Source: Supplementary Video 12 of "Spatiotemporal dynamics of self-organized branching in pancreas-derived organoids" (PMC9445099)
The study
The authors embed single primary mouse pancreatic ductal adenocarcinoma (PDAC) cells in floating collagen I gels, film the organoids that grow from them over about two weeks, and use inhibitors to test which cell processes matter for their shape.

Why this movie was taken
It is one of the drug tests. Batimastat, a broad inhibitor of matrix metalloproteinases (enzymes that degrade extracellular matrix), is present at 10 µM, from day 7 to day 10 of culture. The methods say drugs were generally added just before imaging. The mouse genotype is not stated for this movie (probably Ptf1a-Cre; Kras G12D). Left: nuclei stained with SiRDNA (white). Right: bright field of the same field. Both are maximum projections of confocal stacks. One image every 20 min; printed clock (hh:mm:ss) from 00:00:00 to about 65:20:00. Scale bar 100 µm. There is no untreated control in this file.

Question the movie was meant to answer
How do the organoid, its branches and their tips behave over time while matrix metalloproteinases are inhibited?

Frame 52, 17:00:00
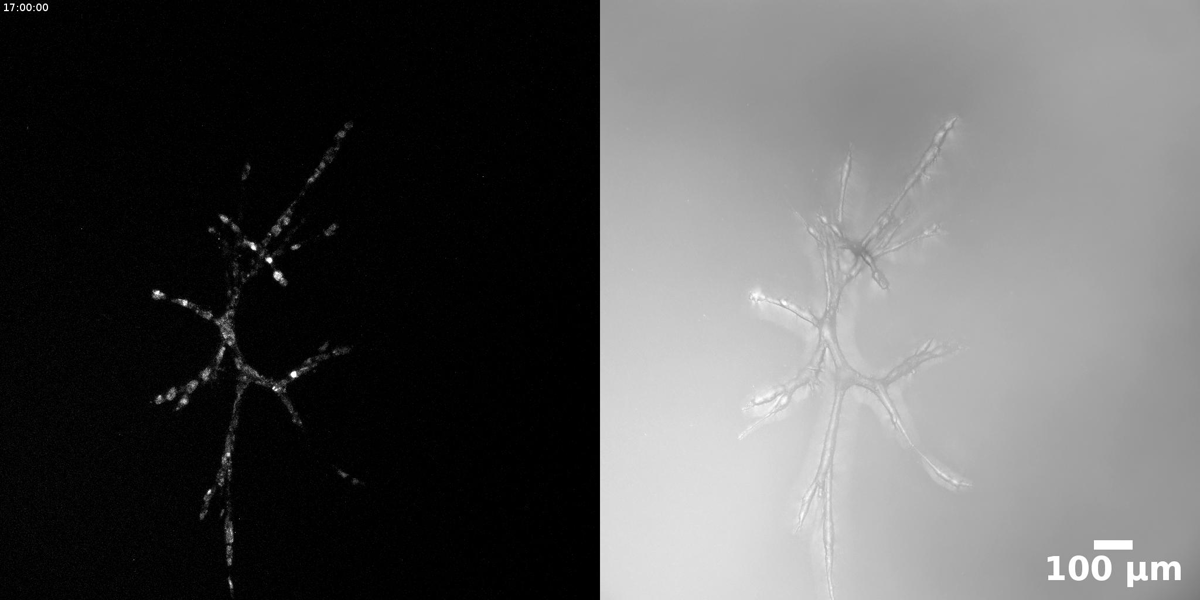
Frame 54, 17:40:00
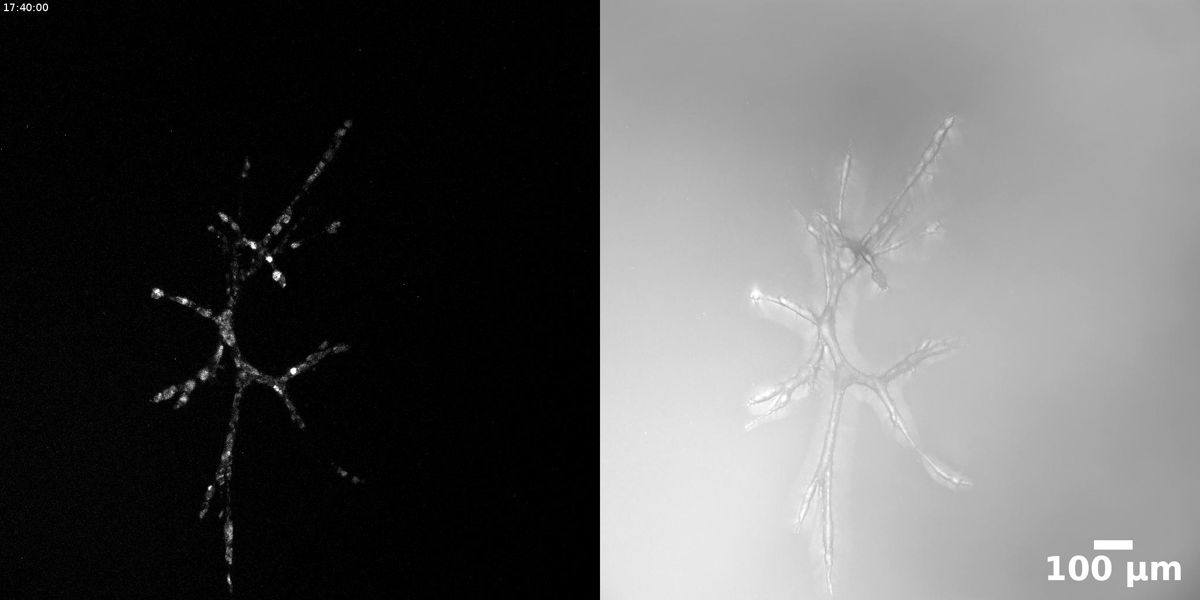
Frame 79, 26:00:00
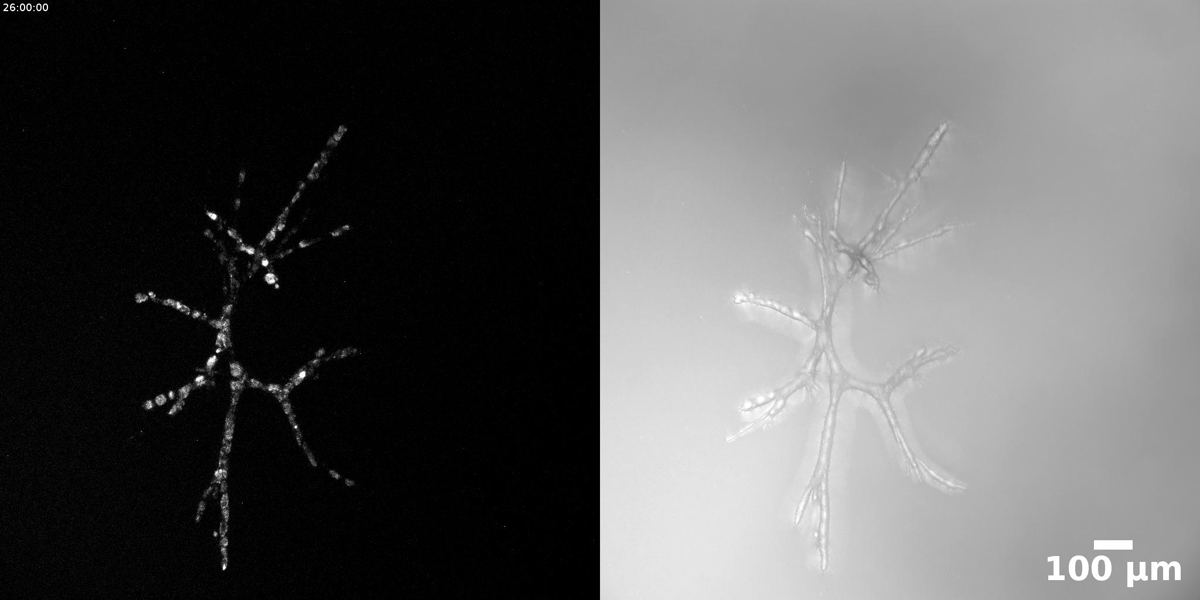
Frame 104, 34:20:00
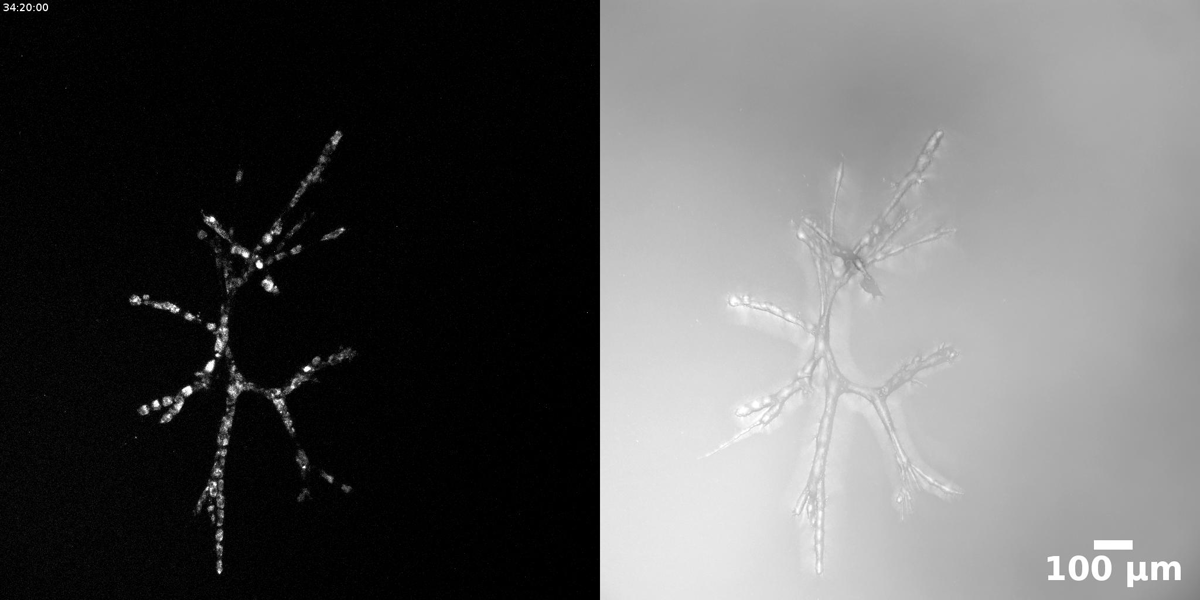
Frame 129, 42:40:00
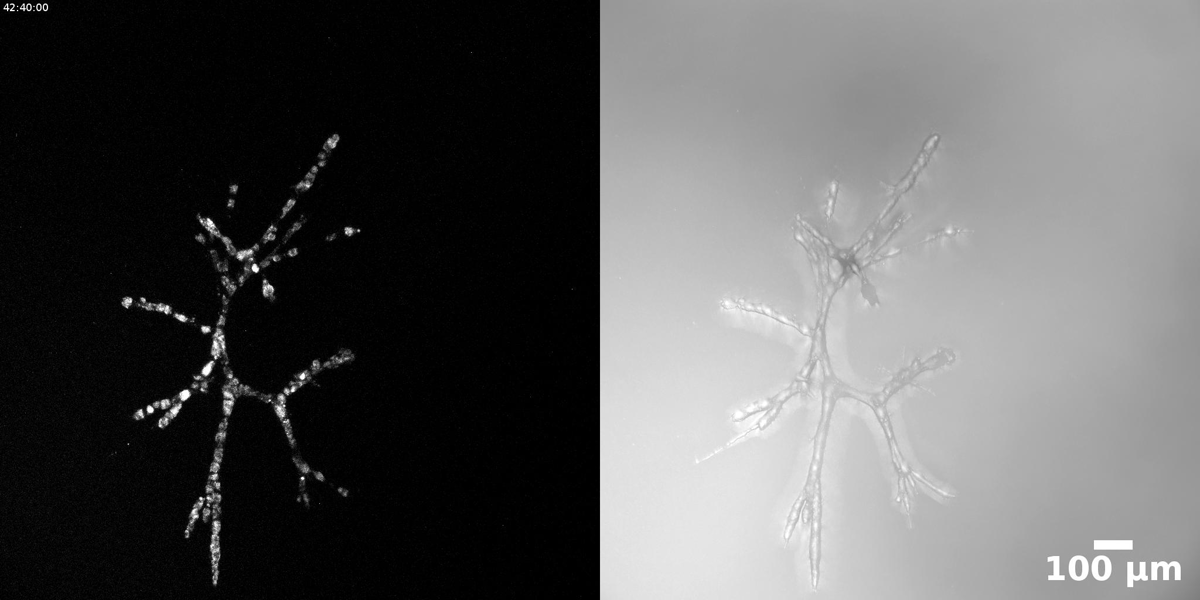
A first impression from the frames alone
A long probe without a resolved nucleus extends, half retracts, re-extends and persists for tens of hours before breaking into beads. Frames: the process emerges at about 15:00-16:00, loses about half its gain by 17:40, regrows to about 23:20, partly withdraws, then extends about 65 µm at 27:20-31:40. It holds length for over 20 h and ends as separated beads. No distinct nucleus enters it. Known: when pores are narrower than nuclei, protrusions can pass while nuclei cannot unless collagen is cut or displaced. Inference: this may be protrusion uncoupled from nuclear translocation, with the unsupported process finally degenerating. The contrast with the main lower tip, where a nucleus caught up in about an hour, makes it notable. Without a control, the cause is open.

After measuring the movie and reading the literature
Drug-treated tumour branch sends out nucleus-free probe
In one pancreatic tumour organoid treated with a drug that blocks matrix-cutting enzymes, one branch pushed a thin process almost 200 micrometres beyond its last visible nucleus in surges and retreats, and the process then broke into a stationary row of beads.

First, what could not be tested: there is no matched untreated control, no collagen image and no membrane marker, and several batimastat supplement figures remained unopened. The cause is therefore open. The observation rests on 1 process in 1 organoid.

That process, at the lower left branch of a mouse pancreatic tumour organoid in batimastat, is real. After drift correction, a kymograph and tip measurements show it emerging at about 15 h, surging, retreating, reaching about 195 µm on the axis at 22:40, withdrawing to 149 µm at 27:20, then advancing to about 234 µm by 34:40. Its end lies almost 200 µm ahead of the last contiguous nucleus. Small DNA-positive spots inside it move back and forth with it, which drift in the bright-field image alone could not produce.

Two parts of the first description need correcting. The process does not stay whole for tens of hours: an isolated end spot is visible by about 37 h, beads by 43-48 h and a gap near 48 h; afterwards the beads stand still while the stump draws back. And it is not empty of DNA signal: its spots measure 85-372 units, against roughly 3000-11500 for neighbouring nuclear blobs. They may be chromatin fragments or dye-filled vesicles. Being sharp, they place that stretch inside the fluorescence stack. This matters because untreated Movie S3 contains one thick branch without DNA signal, evidently outside the stack.

The best reading is a leader-cell protrusion advancing without its nucleus and then fragmenting. Against a tidy version: nuclear stain is dim early, so a faint nucleus could then be missed; the probe, mostly 5-10 µm wide, reaches nuclear width in places; and nuclei still move in this and other branches. A second DNA-free process appears near one other tip in the last 4 h, but its link to the tip is unresolved and it does not bead. A few in-focus S3 tips reach only about 15-60 µm past the last nucleus, by eye.

The paper says that under batimastat leading cells retract protrusions, tips round up and extension stops; its Fig. 5c shows a thin pointed process. Retraction is thus partly reported; re-extension, lack of a nucleus and beading were not found in what I read.

The principle is in print: MMP-inhibited spheroids in dense collagen extend cytoplasm without nuclei, nuclear deformation rises under MMP inhibition, and long carcinoma protrusions form despite MMP inhibitors. What remains new is the time course and break-up of one such process.

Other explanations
1. A nucleus is present but outside the fluorescence stack or too dim early. In untreated S3 one thick branch, by eye about 440 µm at the end, has no DNA signal for much of 24 h. Against it here: sharp DNA spots in the probe, mostly narrow width. Beads beyond about 190 µm are not covered. About 15%.
2. Normal leader protrusion, independent of the drug. The paper describes spiky protrusions in untreated day 7 organoids. The few in-focus S3 tips judged by eye extend about 15-60 µm past the last nucleus; no systematic count. As the cause of the protrusion about 40%; overlaps with the leading reading, which does not need the drug.
3. A collagen bundle or plastic track. S11 shows tracks at a retracting tip. Against: active growth and retreat with moving DNA spots. Under 5% for the active phase; not excluded for the late string or for the second, late process.
4. A dying cell making beads-on-a-string (PMC4490561, abstract only). For: late beads, one DNA-positive. Against: the parent branch persists and thickens. About 15%.
5. The spots as chromatin fragments or as dye in vesicles: cannot be told. The proximal spot brightens about 2.8-fold (23 to 65) while nuclei brighten about 3.2-fold, consistent with general dye loading.

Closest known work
Nearest: PMC10753497 (opened, passages): with GM6001 in dense 3D collagen, tumour spheroids send in only cytoplasmic protrusions and not cell nuclei. Same: MMP inhibitor, collagen, nucleus stays behind. Left as new here: the time course of one such process in a PDAC organoid (surge, retreat, re-extension), the carried DNA-positive spots, and the break-up into beads.
PMC6015082 (opened, passages): MMP inhibition slows invasion about 2-fold and raises nuclear deformation; no long-lived probe in the passages read.
PMC3534040 (opened, passages): EMT carcinoma cells including Panc-1 make long microtubule-based protrusions in collagen that MMP inhibitors do not suppress; single cells with TGF-beta, no nuclear lag or beading in the passages read.
PMC4490561 (search abstract only): beads-on-a-string protrusions of apoptotic monocytes, leaving nuclear contents out.
PMC12177931 (search abstract only): mouse PDAC invasion platform, not checked for this. Wolf et al. 2013, cited within PMC10753497, not opened.

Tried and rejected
Drift or stage jumps as the cause of the retreats: rejected; they persist after registration and the DNA spots move with the process in the other channel. Debris trail or collagen bundle: rejected for the active phase only. S3's dark branch as a control nucleus-free process: rejected, a thick branch best explained by lying outside the DNA stack. Aphidicolin movie as a control: poor, weak early DNA and black frames. A long intact hold with late breakage: rejected in favour of early beading. The late second process as a full repeat: rejected, it is short-lived and its link to the tip is not resolved.

